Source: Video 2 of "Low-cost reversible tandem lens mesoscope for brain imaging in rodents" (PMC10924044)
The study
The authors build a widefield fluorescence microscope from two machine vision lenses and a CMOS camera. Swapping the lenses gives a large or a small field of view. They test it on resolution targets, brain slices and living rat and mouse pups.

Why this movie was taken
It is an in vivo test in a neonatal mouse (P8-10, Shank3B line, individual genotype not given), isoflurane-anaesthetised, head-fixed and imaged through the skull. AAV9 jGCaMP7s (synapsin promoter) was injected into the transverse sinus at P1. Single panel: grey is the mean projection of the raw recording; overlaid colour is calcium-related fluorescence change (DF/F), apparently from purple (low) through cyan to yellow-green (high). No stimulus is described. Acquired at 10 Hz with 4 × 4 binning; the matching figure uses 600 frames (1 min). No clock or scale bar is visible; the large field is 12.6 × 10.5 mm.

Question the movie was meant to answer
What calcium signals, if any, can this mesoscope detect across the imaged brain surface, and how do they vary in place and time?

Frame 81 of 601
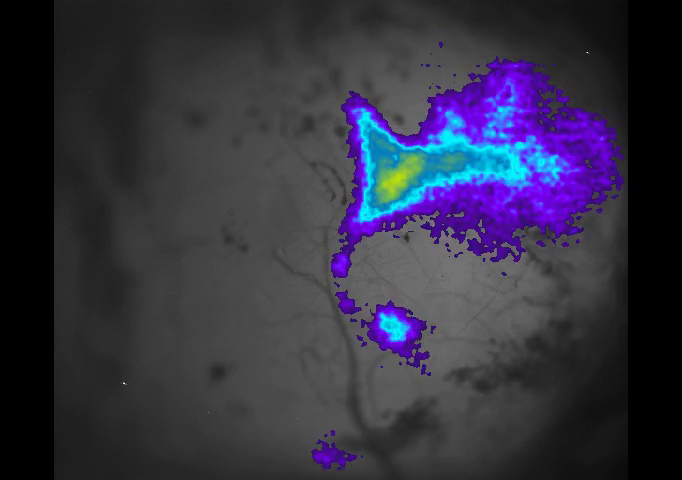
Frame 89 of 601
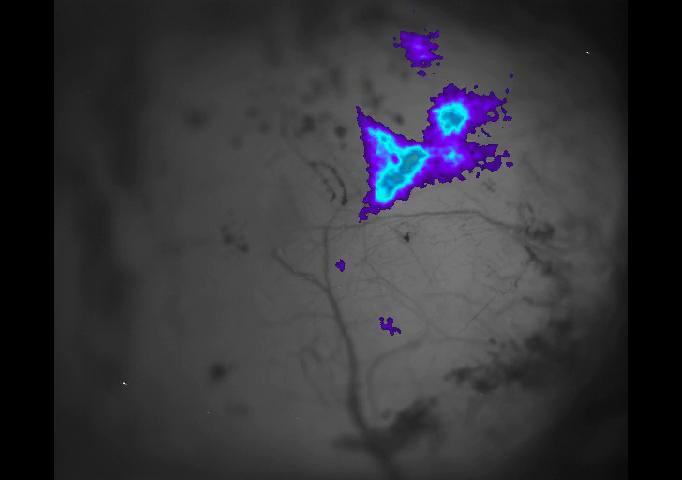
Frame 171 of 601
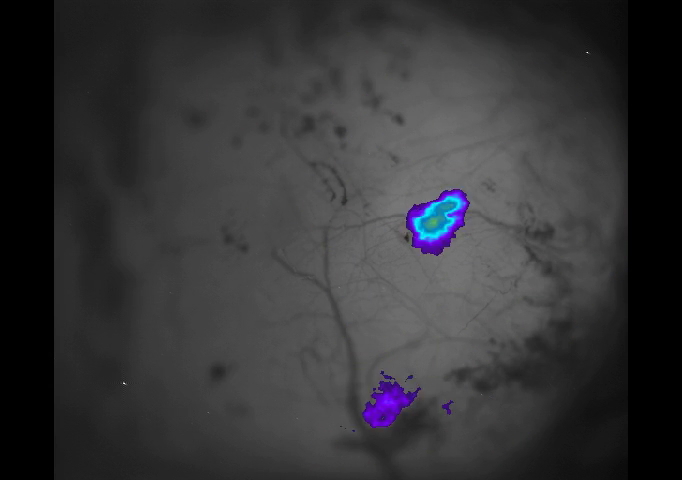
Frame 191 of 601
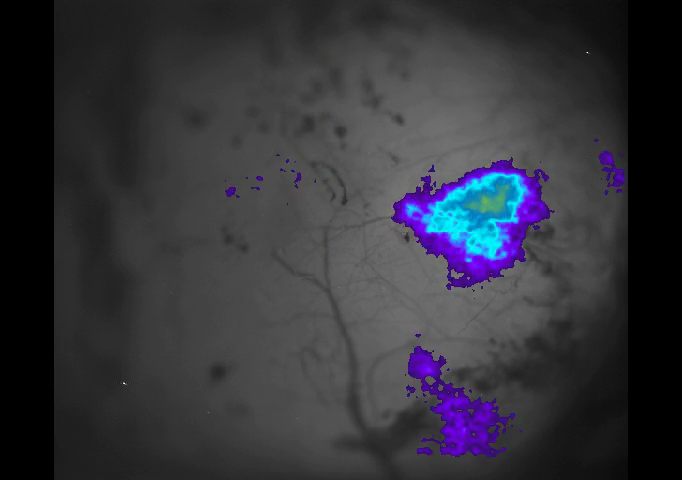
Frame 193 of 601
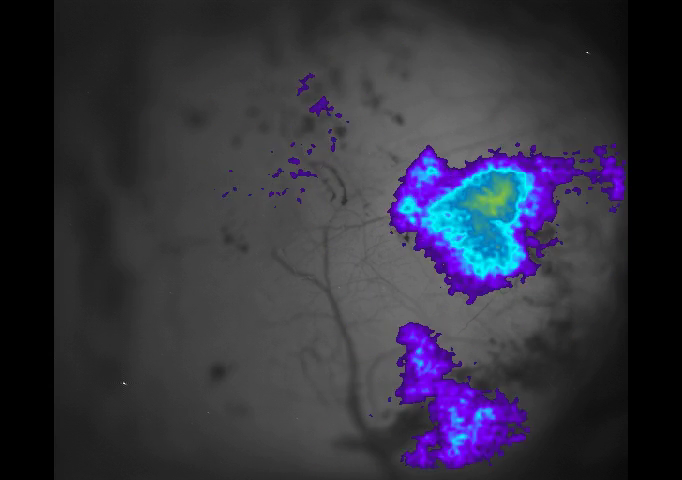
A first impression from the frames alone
Two separate events each get a weak partner across the border about one second later. Seen: the inner band peaks near frame 116 with nothing across the border; a faint patch appears there by frame 121 and is clearer at 127 as the band fades. At frame 176 only scatter lies across the border; a broad domain stands there at 182-187 as the source declines. Both partners are weaker than their source, lag by roughly a second and are displaced toward the upper end of the field relative to it, as a slightly tilted mirror axis would give. Known: callosal conduction takes tens of milliseconds, so a one-second lag is too long for direct relay. Inference: slow recruitment of poorly connected contralateral cortex, an independent event, or a delayed vascular change. In neonatal rodents activity can be followed by vasoconstriction, and less blood would absorb less light and raise apparent DF/F. Against a fixed rule, sampled frames 105-110 after the larger rebound at frame 99 show no partner.

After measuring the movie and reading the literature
Late weak patches: two chosen events, no rule
In a newborn mouse, two brief weak patches of calcium signal peaked about a second after a stronger patch across a sharp line, but most patches in the same minute do not follow that delay, and the line does not look like the brain's midline.

The first reader saw two bursts of cortical calcium signal, each followed about a second later by a weaker patch across a straight border, and read these as partners in the opposite hemisphere. Three things cannot be tested here: where the midline lies, whether blood contributes, and whether one burst causes the other.

The patches are real. In the first event the source peaks at frame 119 and a compact patch at 129, at about 10% DF/F. In the second the source peaks at 175 and the far patch at 183-185, at about 13%. But the far side is already lit at 173, goes dark at 177 and flares again, so only its second flare is late.

The delay is a minority pattern. Of 15 left-side peaks, 3 follow the nearest right-side peak by 0.6-1.4 s and 6 fall within 0.2 s of one (lists). The third delayed case, at frame 203, was new and counts against my reading. The large burst at 93-107 has no partner, and at 503 the left side starts 1.2 s earlier. Lagged correlation is not above time-shifted data (p=0.60 overall; 0.29 and 0.20 for the chosen pairs), though the second pair comes near in the window picked from the event (p=0.056).

The anatomy does not favour an opposite hemisphere. The frames match Figure 8, a 6 x 5 mm field, not Figure 7. A visible midline sinus darkens the image by 23-37% in the other movies; the supposed border reaches about 10%. A vein gathers branches from both sides, and patches straddle the line in 52 of 242 active frames. That last point is weak, since signal also spreads across the true midline in the rat, and the left side is blurred. One hemisphere is therefore likely, not shown; area names are inferred.

Neither movie with a known midline shows a one-second partner: rat hemispheres match at zero lag (r=0.987) and mouse hemispheres show no relation. Front-rear coupling in the mouse is 0.1 s in one hemisphere and absent in the other.

A vascular cause is unlikely because the patches come and go within about a second, whereas evoked blood-volume rises in neonatal rats take many seconds; it is not directly excluded.

The paper does not plot or mention these patches; its four ROIs lie on the other side. Linked and unlinked bursts in sensory and motor cortex of newborn rats are established. I judge this ordinary patchy neonatal activity in one movie, with delay seen in a few selected peaks.

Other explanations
1. Real lagged sensory-to-neighbouring-field sequence, same hemisphere (about 14%). For: 3 of 15 left peaks at 0.6-1.0 s; ROI pair 2 p=0.056; S1-M1 coupling known. Against: 6 of 15 near-simultaneous, no whole-movie lag; 0.1 s in the one coupled hemisphere of SD003.
2. Slow recruitment of the opposite hemisphere (about 7%). For: rough mirror positions, unseen midline. Against: no sinus-like line, vein from both sides, inconsistent lag, one reversed order; 0 of 2 movies with a known midline show it.
3. Motion, focus or video artefact (about 4%). For: dim, defocused side. Against: compact patches, no coloured pixels in 137-165. The grey background is a fixed mean image, so motion is untested.
4. Delayed vascular/absorption change (about 3%). For: one wavelength, no haemodynamic correction described. Against: 10-13% swings within about a second, 1.6-2 mm from the source; in neonatal rats the evoked late blood-volume rise peaks about 30 s after onset of a 10 s stimulus (PMC5733043). Not directly excluded.

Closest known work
Nearest: PMC4806652 (opened), review of neonatal spindle bursts. Same: S1 and M1 bursts in newborn rat are linked within one hemisphere, stimulation giving S1 then M1, or M1 leading; a fraction are unlinked; interhemispheric synchrony starts low. Differs: electrodes/VSDI, rat, P3-P5. Left as new: only that one P8-10 mouse movie shows similar patchy activity, with 3 of 15 far-side peaks delayed by 0.6-1.0 s.
PMC5174115 (opened): review; VSD bursts in isoflurane-anaesthetised P5 rat, callosum in adult bilateral synchrony. No one-second partner in the passages read.
PMC5733043 (opened): slow evoked optical signals in neonatal rats; reflectance, not calcium.
PMC3507157 and PMC10352318 (not opened; listed): callosal development; neonatal neurovascular coupling at P15.

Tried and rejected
Registration of the small field to SD003 failed (best correlation 0.26, inconsistent poses), so the animal, midline position and area names remain unknown. Correlations use thresholded colour data, so sub-5% lead-in is invisible and weak coupling can be missed; the same measure finds obvious coupling (SD001, r=0.987). ROI pairs were drawn after seeing the events, which favours the claim, yet gave no significant peak. The grey-background change (0.4 grey levels on average) was dropped as evidence because the background is a fixed mean image. My first draft gave the border dip as about 9%; the largest value is 9.9%. The peak count was made by hand from a check's lists.

